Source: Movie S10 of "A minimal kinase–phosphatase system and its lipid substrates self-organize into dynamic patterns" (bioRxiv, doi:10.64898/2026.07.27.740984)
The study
The authors purify the Legionella PI 3-kinase MavQ, which converts the membrane lipid PI to PI3P, and the PI 3-phosphatase SidP, and study their behaviour on artificial membranes. No cells are present.

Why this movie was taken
It is part of the tests of how MavQ binds membranes. Silica beads (5 µm) coated with a lipid bilayer (BSLBs; 95% DOPC, 5% PI) are incubated with 50 nM MavQ, without SidP, and AMPPNP, a slowly hydrolysable ATP analogue added before imaging. Bead membranes are purple (ATTO 647N PE), MavQ is orange (25% mEGFP-tagged), and the PI3P probe mTagBFP2-2xFYVE_Hrs (50 nM) is blue. Confocal imaging; three panels of the same field: left, MavQ and beads; middle, PI3P probe and beads; right, MavQ and PI3P probe. The white box marks an area shown enlarged in a figure. The printed clock runs from 0 to 240 min over 17 frames. Scale bar 50 µm.

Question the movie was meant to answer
With AMPPNP, do MavQ and the PI3P probe signals on the beads change over time, and how do they compare from bead to bead?

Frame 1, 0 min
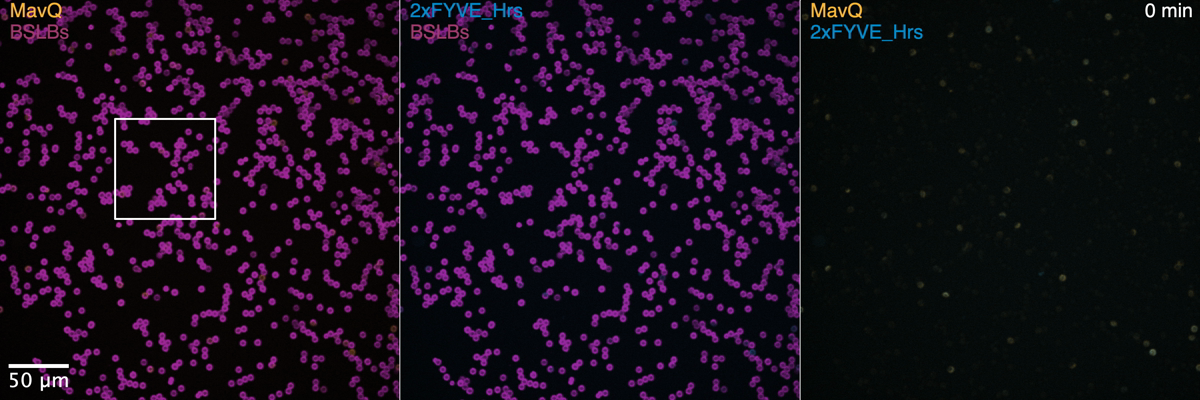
This is a reconstituted lipid kinase reaction in which each 5 µm bead carries its own fluid bilayer, so every bead is a separate reaction compartment sharing one pool of soluble protein. MavQ must dock from solution and transfer the γ-phosphate of ATP to the 3-position of PI, making PI3P, which the tandem FYVE domains of the probe recognise. If PI3P also helps hold MavQ, binding and catalysis would reinforce each other, and beads could diverge. AMPPNP tests this: it can fill the nucleotide pocket, but its β–γ imido bridge should make phosphate transfer very slow, so binding can be followed with little product. SidP is absent, so any PI3P formed should persist.

At 0 min the bead membranes are almost all evenly labelled, yet MavQ is barely recruited. Only a scattered minority of beads carry weak MavQ rings, some of them incomplete crescents, while most are indistinguishable from background. A few of these MavQ-positive beads also carry probe, and others show MavQ with little or none. So recruitment is already uneven across beads of nominally identical composition, probably reflecting differences in bilayer quality or lipid content. The sparse probe could mean trace PI3P made before imaging, or nonspecific sticking at membrane defects; this frame cannot separate them.

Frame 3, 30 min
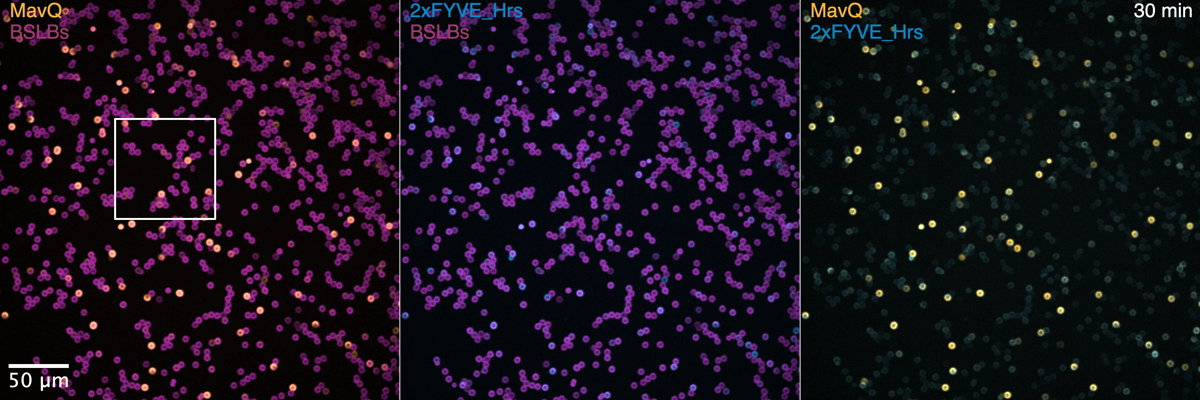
MavQ now recruits in a nearly all-or-none way: by 30 min several dozen beads carry dense, mostly complete MavQ rings, while most neighbours stay low. Only a few had switched at 15 min, and many went from faint to bright in the next 15 min, so recruitment accelerates after a bead-specific delay. This fits self-reinforcing binding, through PI3P or MavQ–MavQ contacts. Initial MavQ raises the odds without deciding the outcome: of the 25 measured beads with most MavQ at 0 min, about 60% have switched, against under 10% of the others. Early docked MavQ, or the bilayer feature that let it dock, therefore probably helps start a coat.

The PI3P probe behaves differently. It spread weakly over most beads by 15 min, before most MavQ switching, then rose further on many MavQ-rich beads; one bead that was mainly MavQ at 15 min had gained clear probe by 30 min. Some PI3P is therefore probably being made on most beads, from slow AMPPNP use or contaminating ATP. Probe settling nonspecifically is unlikely, because in the companion movie with the non-hydrolysable analogue AMPPCP the beads gain no probe above the solution. Beads that switched by 30 min already carried somewhat more probe and more MavQ at 15 min. Probe-to-MavQ ratios vary between bright beads, so the two are linked but not proportional.

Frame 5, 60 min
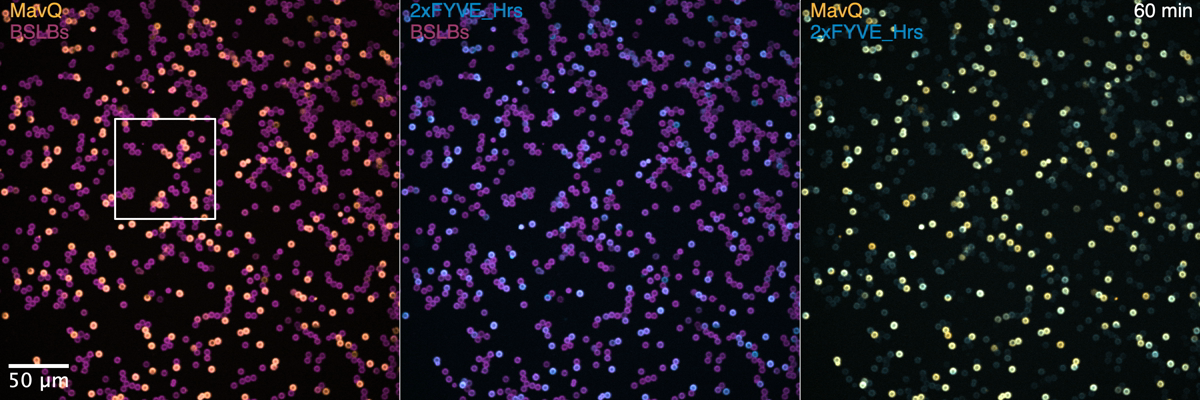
MavQ keeps spreading by converting whole beads rather than by loading all of them gradually. The largest wave comes between 30 and 45 min, when many near-dark beads acquire full MavQ rings. Fewer switch by 60 min, and most beads are still low. Beads touching a switched neighbour often stay low, so each bilayer seems to cross its own threshold. The slowing could reflect depletion of the shared MavQ pool or the easiest beads having already switched.

The bulk of the probe trails MavQ. Several beads that were MavQ-dominated at 30 min gain probe over the next two time points, as do beads that switched only at 45 min. That suggests accumulated MavQ makes more PI3P, although bound MavQ could also initially mask PI3P from FYVE. A few beads remain MavQ-rich but probe-poor, and a few probe-positive beads have so far recruited little MavQ, so detectable probe does not guarantee switching. The weak probe on beads still low nevertheless rises slightly from 30 to 60 min, and among beads that were low at 30 min, those with somewhat more probe and more residual MavQ were likelier to switch. Slow PI3P production on each bilayer may therefore help set its threshold.

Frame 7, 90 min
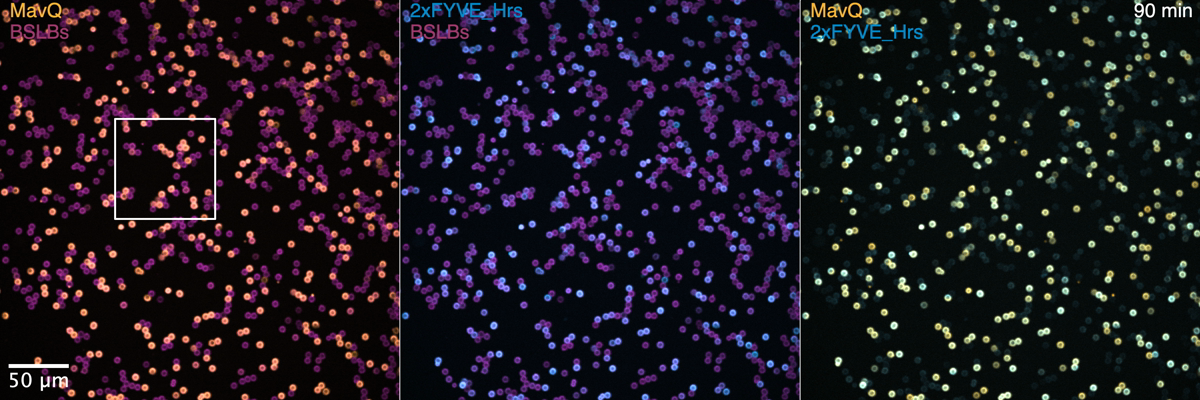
MavQ is still converting beads one at a time, with a fresh group switching by 75 min and more by 90 min, so the slowdown in the last note was not the start of a plateau. Beads that already carried MavQ keep dense coats while new ones load, so depletion of the shared pool is not yet clearly limiting.

Several near-dark beads load fully within one 15 min step, whereas others pass through faint intermediate rings. This suggests that, once past a bead-specific delay, MavQ recruits more of itself, at a rate that also differs between bilayers.

Many beads that are MavQ-dominated when they switch gain probe by the next time point, so most of the probe again arrives after MavQ. Slow PI3P production would explain this, but slower FYVE access to a MavQ-crowded membrane remains possible. A few coats stay MavQ-rich and probe-poor, so a dense coat can persist with little FYVE-accessible PI3P. Low beads show no general rise in probe, yet those that now switch tended to carry more of it at 60 min, and had gained about twice as much over the preceding half hour as those that stay low. Small amounts of PI3P may therefore come before the coat.

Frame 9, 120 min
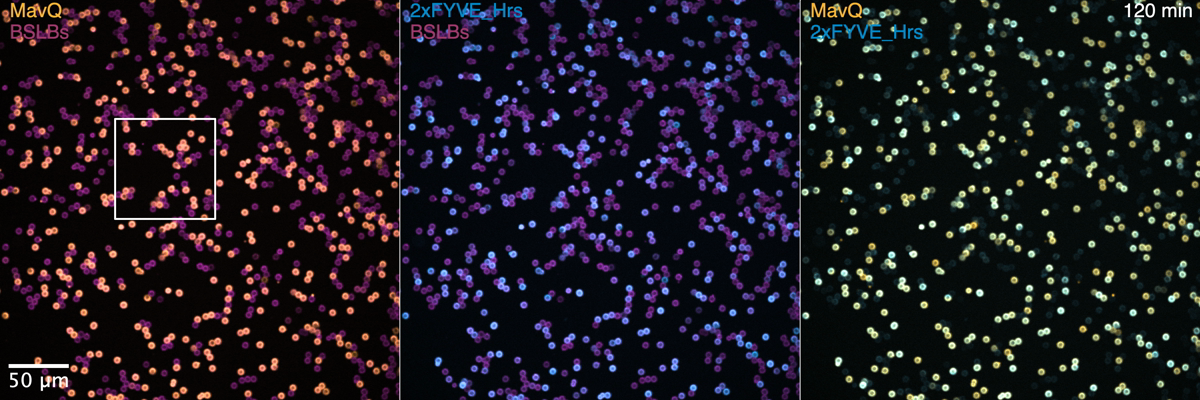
MavQ is still converting beads one by one at 120 min, about as it did in the previous interval, and coated beads show no obvious loss of MavQ. Several beads with faint rings at 90 min are fully coated by 105 min, and some that were near-dark at 105 min carry dense rings by 120 min. A few intermediate rings hardly advance, so loading is not equally committed on every bilayer. In one crowded cluster and one touching pair, neighbours switch close together, but many touching beads stay low, so any spread by contact is weak at best.

The newest coats are clearly MavQ-dominated, whereas many older ones are richer in probe. Beads that switched at 105 min gain little probe by 120 min, so the catch-up by the next time point noted earlier is less consistent now. Slow PI3P production could explain this, as could earlier beads holding much of the limited probe. A few probe-positive beads still recruit little MavQ.

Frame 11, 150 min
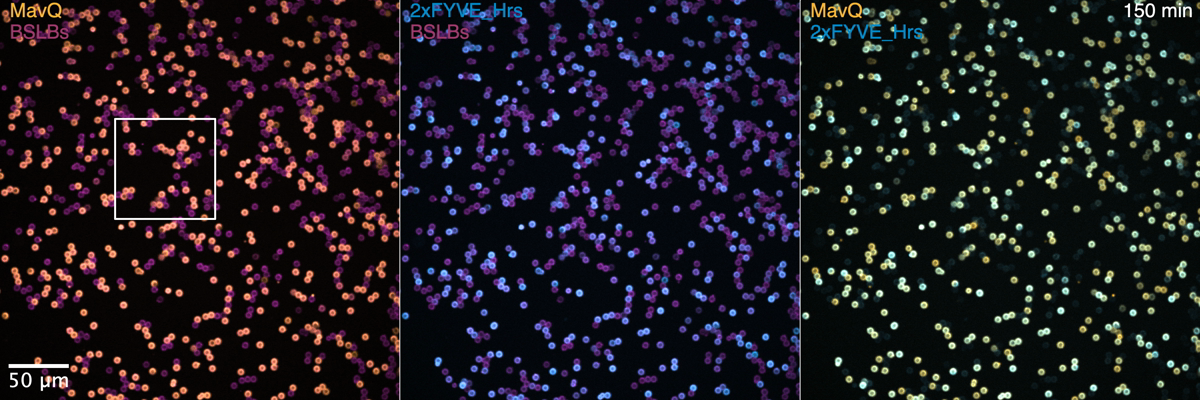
MavQ is still being recruited to individual beads after more than two hours, while established coats show no clear loss. Some bilayers that were near-dark at 120 min carry full rings by 135 min, and another small group switches by 150 min, including beads beside already coated ones. Many equally close neighbours stay low, and a few faint rings barely advance. Such a long, variable wait followed by loading within about 15 min suggests a rare, bead-specific nucleation step and then self-reinforcing binding. If depletion of soluble MavQ is slowing this, it has not stopped it.

The latest coats, including several in a crowded cluster, are again MavQ-dominated, and those formed by 135 min gain little probe by 150 min. Older probe-rich beads stay probe-rich. Dense MavQ therefore assembles without matching FYVE binding. Even so, the beads that switch are not random: most come from the third of low beads with the most probe at 120 min, and their weak probe had crept up beforehand while that on other low beads had not. They also carried slightly more MavQ. This fits a little PI3P starting the coat and MavQ then loading fast, but traces of bound MavQ that make the PI3P could equally come first.

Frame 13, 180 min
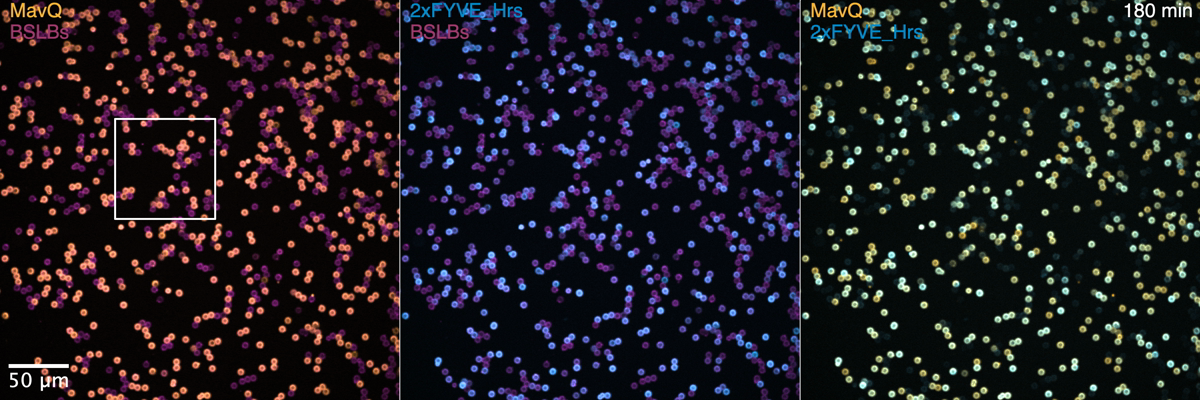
MavQ is still nucleating on single bilayers three hours in, but now only a sparse set of beads converts while most of the field keeps its earlier state. A few beads that were low at 150 min carry full rings by 165 min. Others carry an intermediate ring at 165 min and a dense one at 180 min, and a few that were low at 165 min are coated by 180 min, one of them beside an already coated bead. Late beads therefore still load within about 15 to 30 min, so the long wait probably lies in starting a coat rather than growing it.

Established coats show no clear loss over this half hour. About 5 to 7% of the remaining low beads switch in each 15 min step, much as in the previous half hour, so having fewer low beads left can account for the sparseness without a further fall in soluble MavQ.

Probe differences between beads persist, with little catch-up on MavQ-dominated coats and no general rise on unswitched beads. The beads that switch nevertheless began the interval with more weak probe, and slightly more MavQ, than those that stay low. If PI3P is still being made, its FYVE-accessible gain is small here, but it may still mark which bilayers are ready.

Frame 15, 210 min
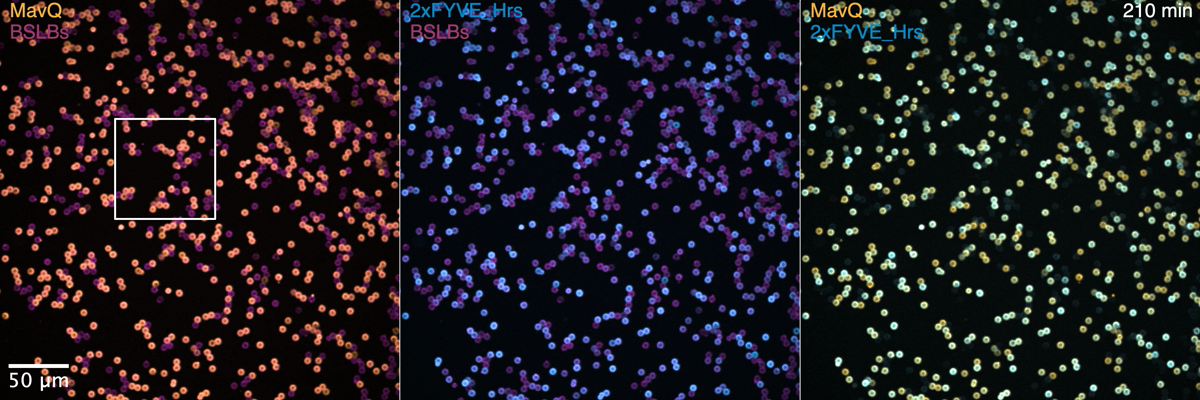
MavQ is still nucleating new coats after three hours, and the rate does not fall further: about 6 to 7% of the remaining low beads switch in each 15 min step. Neither susceptible bilayers nor soluble MavQ has therefore run out. One near-dark bead carries a full ring by 195 min, and another stays low at 195 min and is dense by 210 min. Others step from low through an intermediate ring at 195 min to a full coat. Growth therefore remains fast on beads that waited hours, which keeps initiation as the probable bottleneck.

In one tight cluster within the boxed area, several touching beads fill in over this half hour. Contact might help there, but neighbours elsewhere, and some in that area, stay low despite touching coated beads.

The newest coats are again MavQ-dominated, and older coats persist without clear loss. Probe shows no general rise on unswitched beads, so MavQ loading outpaces any gain in FYVE-accessible PI3P. As before, the beads that switch started among the low beads with most probe, so slight differences in PI3P may still set the order.

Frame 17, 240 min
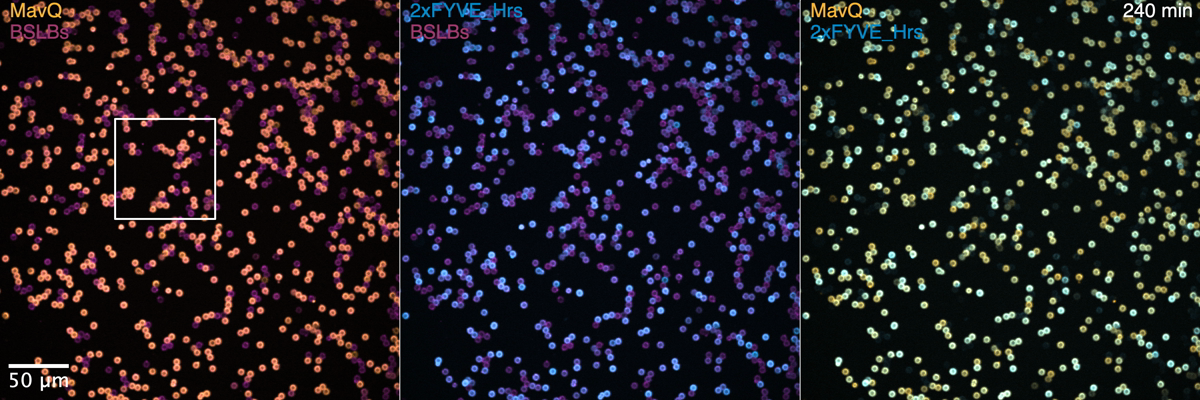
MavQ is still nucleating new coats at four hours, so the membranes have not reached a final state. In one small cluster, two low beads beside a coated one are full by 225 min. An isolated low bead passes through a weak ring at 225 min to a dense one at 240 min, and a bead within a touching chain stays low at 225 min, then fills by 240 min. Within the boxed area, a few low beads near coated neighbours now carry only weak rings. Slow starts followed by rapid growth therefore persist, although many beads remain low, some touching coated ones.

Established coats show no clear loss, and probe on them and on unswitched beads barely changes. Over the whole movie, MavQ spreads bead by bead while probe signal varies widely among similarly coated beads, so coat density is not set by the amount of FYVE-accessible PI3P. Weak probe came first on nearly all beads and was usually stronger on those about to switch, so a few PI3P molecules nucleating a cooperative MavQ coat is now the better-supported trigger. The same beads also tended to carry slightly more MavQ, so this movie cannot say which comes first.

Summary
MavQ docks from a shared solution onto beads that each carry a separate PI-containing bilayer. AMPPNP can occupy its nucleotide pocket but should support only slow PI phosphorylation. At 0 min a few beads carry weak MavQ. Recruitment accelerates between 15 and 45 min, and by 60 min about 30% of measured beads have dense coats. Beads then keep switching individually, at about 5 to 10% of the remaining low beads per 15 min, each usually loading within 15 to 30 min. By 240 min about 70% are coated, but many remain low. Coats persist, and early ones dim by only about a tenth from their peak, which bleaching could explain.

The FYVE probe spreads weakly over most beads by 15 min, before most coats form, then rises strongly on coated beads after MavQ loads. Beads that switch later gain less probe, even at the same age. Slow starts and rapid growth suggest rare nucleation followed by positive feedback, through PI3P, MavQ–MavQ contacts or both.

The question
Both signals change over time, and beads differ strongly. MavQ rises asynchronously and almost all-or-none, giving coated and low beads side by side (60, 120, 180 and 240 min, against 0 min). Most probe appears on the same beads, after MavQ, but its ratio to MavQ varies: some coats stay MavQ-dominated, and a few probe-positive beads wait long for MavQ.

The movie answers the descriptive question clearly and the mechanism partly. In the companion AMPPCP movie, beads gain no probe and MavQ does not spread, so the slow response here probably needs some phosphate transfer, from AMPPNP or contaminating ATP. In the companion ATP movie nearly every bead gains probe and MavQ within 15 min, so the long, scattered delays belong to the slow nucleotide. No inactive-kinase control appears here.

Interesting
1. Among low beads, those with more weak probe, and slightly more MavQ, are likelier to switch next, from 15 min to the end. A few PI3P molecules made by chance could nucleate a cooperative coat. High confidence in the pattern, moderate in the cause, since MavQ and PI3P rise together. Test: seed beads with graded PI3P, and compare kinase-dead MavQ and MavQ that cannot bind PI3P.

2. Beads of nominally identical composition wait from minutes to hours, then load fast, and coated neighbours do not detectably raise the odds. The roughly steady chance of switching after 60 min fits a rare random start, though fixed differences in bilayer quality or PI content would also spread the delays. High confidence in the variability, moderate in nucleation. Test: fit waiting times across MavQ and AMPPNP concentrations.

3. Late coats carry much less probe than early ones of equal age, and weak probe on beads that never switch falls slightly after 60 min. Coated beads may draw away limited probe, late bilayers may make PI3P more slowly, or dense MavQ may exclude FYVE; in the ATP movie bead probe falls after 15 min while MavQ is still rising. High confidence in the pattern, low in the cause. Test: raise or add probe late, measure PI3P chemically, and reduce illumination.

